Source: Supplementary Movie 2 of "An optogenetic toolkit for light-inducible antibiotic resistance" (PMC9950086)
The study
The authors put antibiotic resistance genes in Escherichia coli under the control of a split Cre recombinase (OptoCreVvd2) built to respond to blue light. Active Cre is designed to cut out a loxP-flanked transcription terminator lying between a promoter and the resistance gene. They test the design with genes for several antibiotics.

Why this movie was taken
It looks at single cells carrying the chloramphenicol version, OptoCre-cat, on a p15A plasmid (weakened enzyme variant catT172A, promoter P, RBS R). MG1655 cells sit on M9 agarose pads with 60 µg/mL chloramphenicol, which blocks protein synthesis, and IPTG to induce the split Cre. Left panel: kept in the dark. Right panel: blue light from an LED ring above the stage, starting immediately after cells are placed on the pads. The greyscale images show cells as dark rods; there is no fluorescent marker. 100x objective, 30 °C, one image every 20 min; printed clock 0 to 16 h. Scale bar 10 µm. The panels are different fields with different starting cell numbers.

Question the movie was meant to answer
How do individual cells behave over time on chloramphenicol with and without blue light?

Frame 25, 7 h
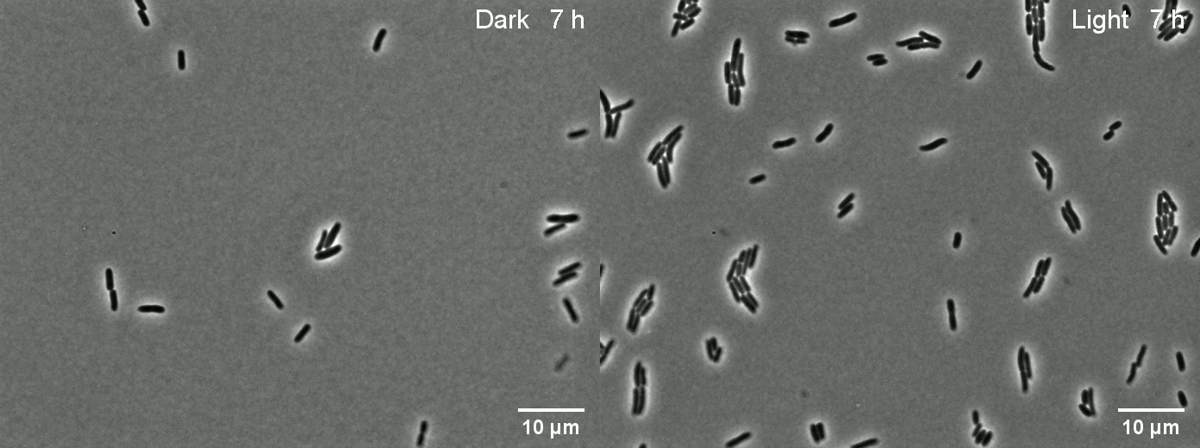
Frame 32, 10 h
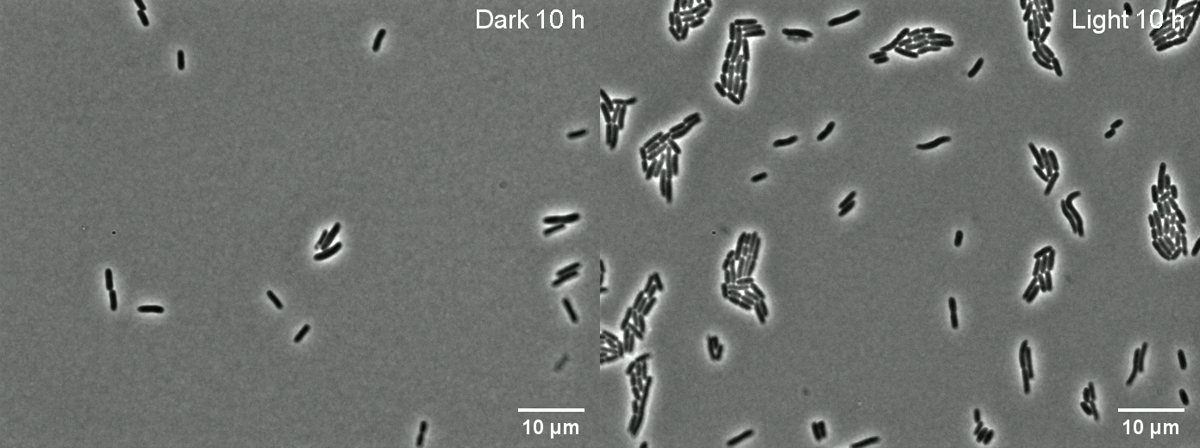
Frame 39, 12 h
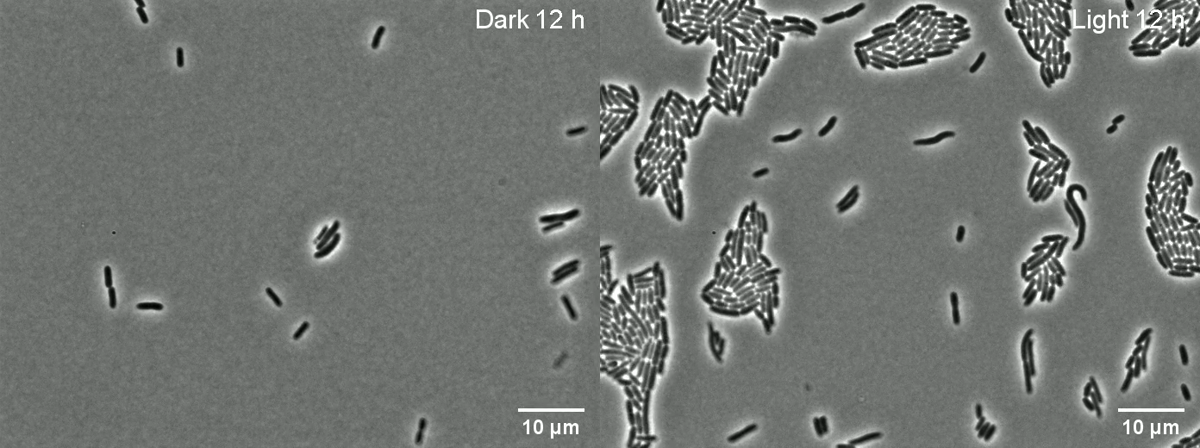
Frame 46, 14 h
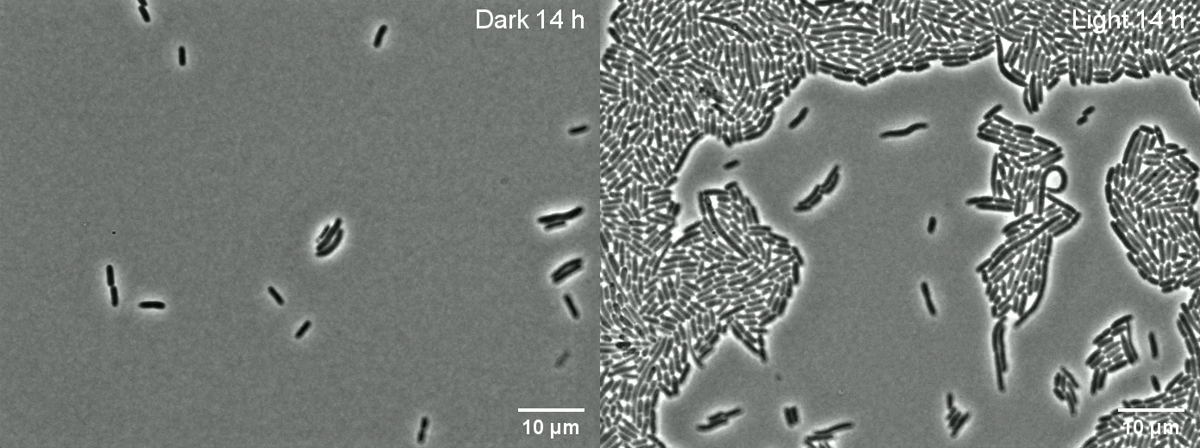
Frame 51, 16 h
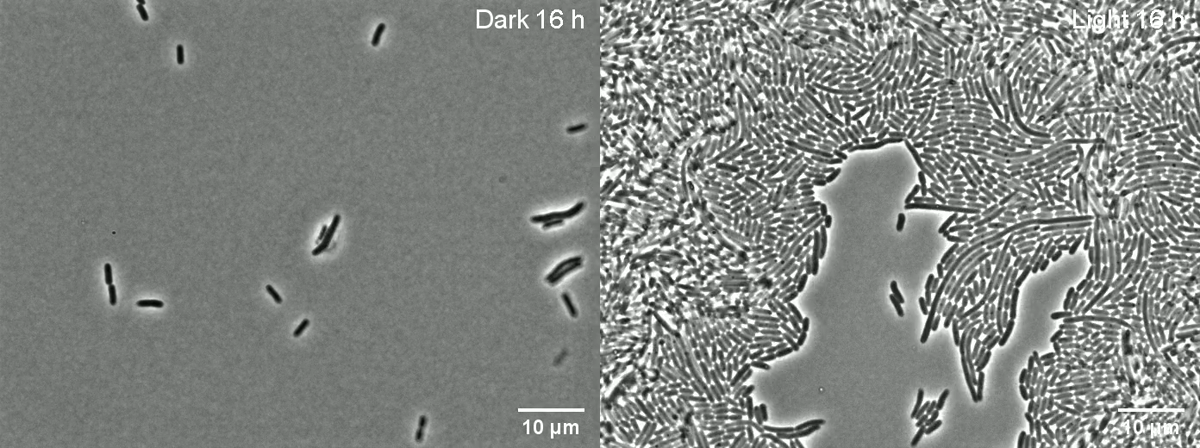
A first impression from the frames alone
Late awakening does not follow distance to the growing colonies. Seen: a constricted pair that stayed unchanged for about 10 h starts to lengthen at about 10-12 h and becomes a chain of several cells by 15 h. It is still several micrometres from the nearest colony when it starts. A short rod much closer to that colony's tip stays the same size until the sheet overruns it. At 16 h a short rod touching the sheet is still unchanged, while a longer rod farther away has divided. Known: CAT-bearing cells can detoxify chloramphenicol for neighbours. Inference: local detoxification alone does not set who wakes. A cell-intrinsic state (recombined plasmid number, residual CAT, surviving ribosomes) must gate the response, even if falling drug is the trigger. The notes discuss the lone rod but not this reversed order of distance.

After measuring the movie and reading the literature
Late growth not visibly ordered by neighbour distance
In one lit field of drug-arrested bacteria, a cell pair about 12 micrometres from growing neighbours restarted while a rod about 2 micrometres away never did, and across 8 late starters and 8 cells that stayed quiet, distance did not detectably decide who restarted.

Chloramphenicol stops protein synthesis, and cells that make CAT can inactivate it and so may help neighbours. The first reader saw that late-restarting cells are not those nearest the growing colonies and concluded that a cell-internal state must gate restart.

What cannot be tested comes first. There is no reporter for excision or CAT, no cat-less sensor cell, no viability stain, and one suitable field. The mechanism is therefore untested, and the only other movie has too few late and quiet cells to repeat the comparison.

The main sighting is real. The middle pair passed 20% growth with growing mass 11.6 um away and became a chain. A short rod was approached to about 2 um, kept its size, and was overrun. Two details do not hold fully: the pair was creeping before it restarted, and the two lone rods were at similar distances when the longer one began.

Counting the field, 8 of 16 founders not yet started at frame 28 restarted later, one doubtfully and one marginally, and 8 stayed quiet until last seen alone. Distance did not order these restarts (mean rank 0.47, p=0.77). At a stricter threshold the trend leaned towards nearer cells (0.33, p=0.13), and the test would usually miss effects reaching 5-10 um. The same distances do predict overrunning in 7 of 7 cells' order closely (rho=0.91).

I looked for an earlier sign of internal difference. At frame 20, 8 of 8 late founders but 2 of 8 quiet ones had grown at least 4%. This is fragile: two other masks give p=0.065 and 0.10 at that frame, grouping by later growth alone gives p=0.05, and 3 of 13 dark founders creep as well. Small growing clusters already lay about 8 um away, so the creep does not precede all neighbours.

An internal difference remains the likeliest reading, at about 65%. The drug dose sits near the limit for uninduced cells in liquid, so small differences in leak or uptake could matter. It is not proof that neighbours play no part: diffusion should even out the drug over micrometres (assumed values), so distance may not report exposure. Quiet cells may also be dead, as the paper suggests.

The paper plots the late recovery tail without a spatial analysis. Partial, delayed outgrowth near CAT cells (PMC5189934) and dormant cat-bearing E. coli (PMC10953537) are known. What is left is a small one-field spatial count.

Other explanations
1. Micrometre-scale local detoxification sets wake time: about 12%. Against: the #18/#19 reversal and no rank effect. For: 30%-threshold lean (0.33, p=0.13) and low power beyond 3 um.
2. All live cells respond alike to falling drug and the quiet ones are dead or irreversibly damaged: about 18%. For: the paper itself proposes nonviable cells; the light-panel negative control rises slightly by 16 h. Against: spread of onsets over frames 31-50. No viability stain, so not separable.
3. Within the committed reading: independent slow excision or leak with no neighbour role, versus pad-wide decline acting on unequal cells. Dark #7 grew to 2.0x and #5 to 1.5x with no growing colony visible in their field, so neighbours are not required; neither version is shown.
4. Artefact (drift, display, tracking): about 5% for the main reversal, which is visible by eye.

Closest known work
Nearest: PMC5189934 (opened): on gel with chloramphenicol, CAT-expressing cells let only a fraction of sensitive pneumococci grow out after 8 h. Same: delayed outgrowth of only some arrested cells near CAT-bearing ones. Differs: separate sensitive strain, sensitive cells reported to need CAT cells in close vicinity; no distance-to-restart test in the passages read.
PMC10953537 (opened): isogenic cat-bearing E. coli hold growing and dormant states on chloramphenicol; a slow, dim cell resumed after drug removal. Differs: perfused chamber, constitutive cat.
PMC6181935 (opened): efflux-pump neighbours slow adjacent pump-less cells in chloramphenicol, so proximity can matter; different mechanism and sign.
PMC4822139 (abstract only): unequal growth resumption in isogenic E. coli.
Left as new: a one-field count that distance did not detectably order late restart in light-activated cat cells.

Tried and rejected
- Early wakers appearing to sit away from biomass (p=0.003): vanished once founders' own growth and three tracking jumps (#13, #18, #38) were corrected.
- Birth size: no link to onset (rho=-0.15, p=0.40, n=34) or to late vs quiet (p=0.23).
- Early creep as a firm result: rejected, because it depends on mask and grouping. My first dark comparison left out three growing dark founders; with them included, 3 of 13 creep.
- Light vs dark late onset 8/17 vs 1/12, p=0.04: not used; dark trio #6 also crosses 20%, giving 2/12, and one light founder merged early.
- Lone-rod reversal at onset: too weak.
- Pad-wide drug decay: 1.4 to 463 h over assumed values, so undecided.
- Literature searches: no direct test of restart time against distance to CAT-bearing kin was found.

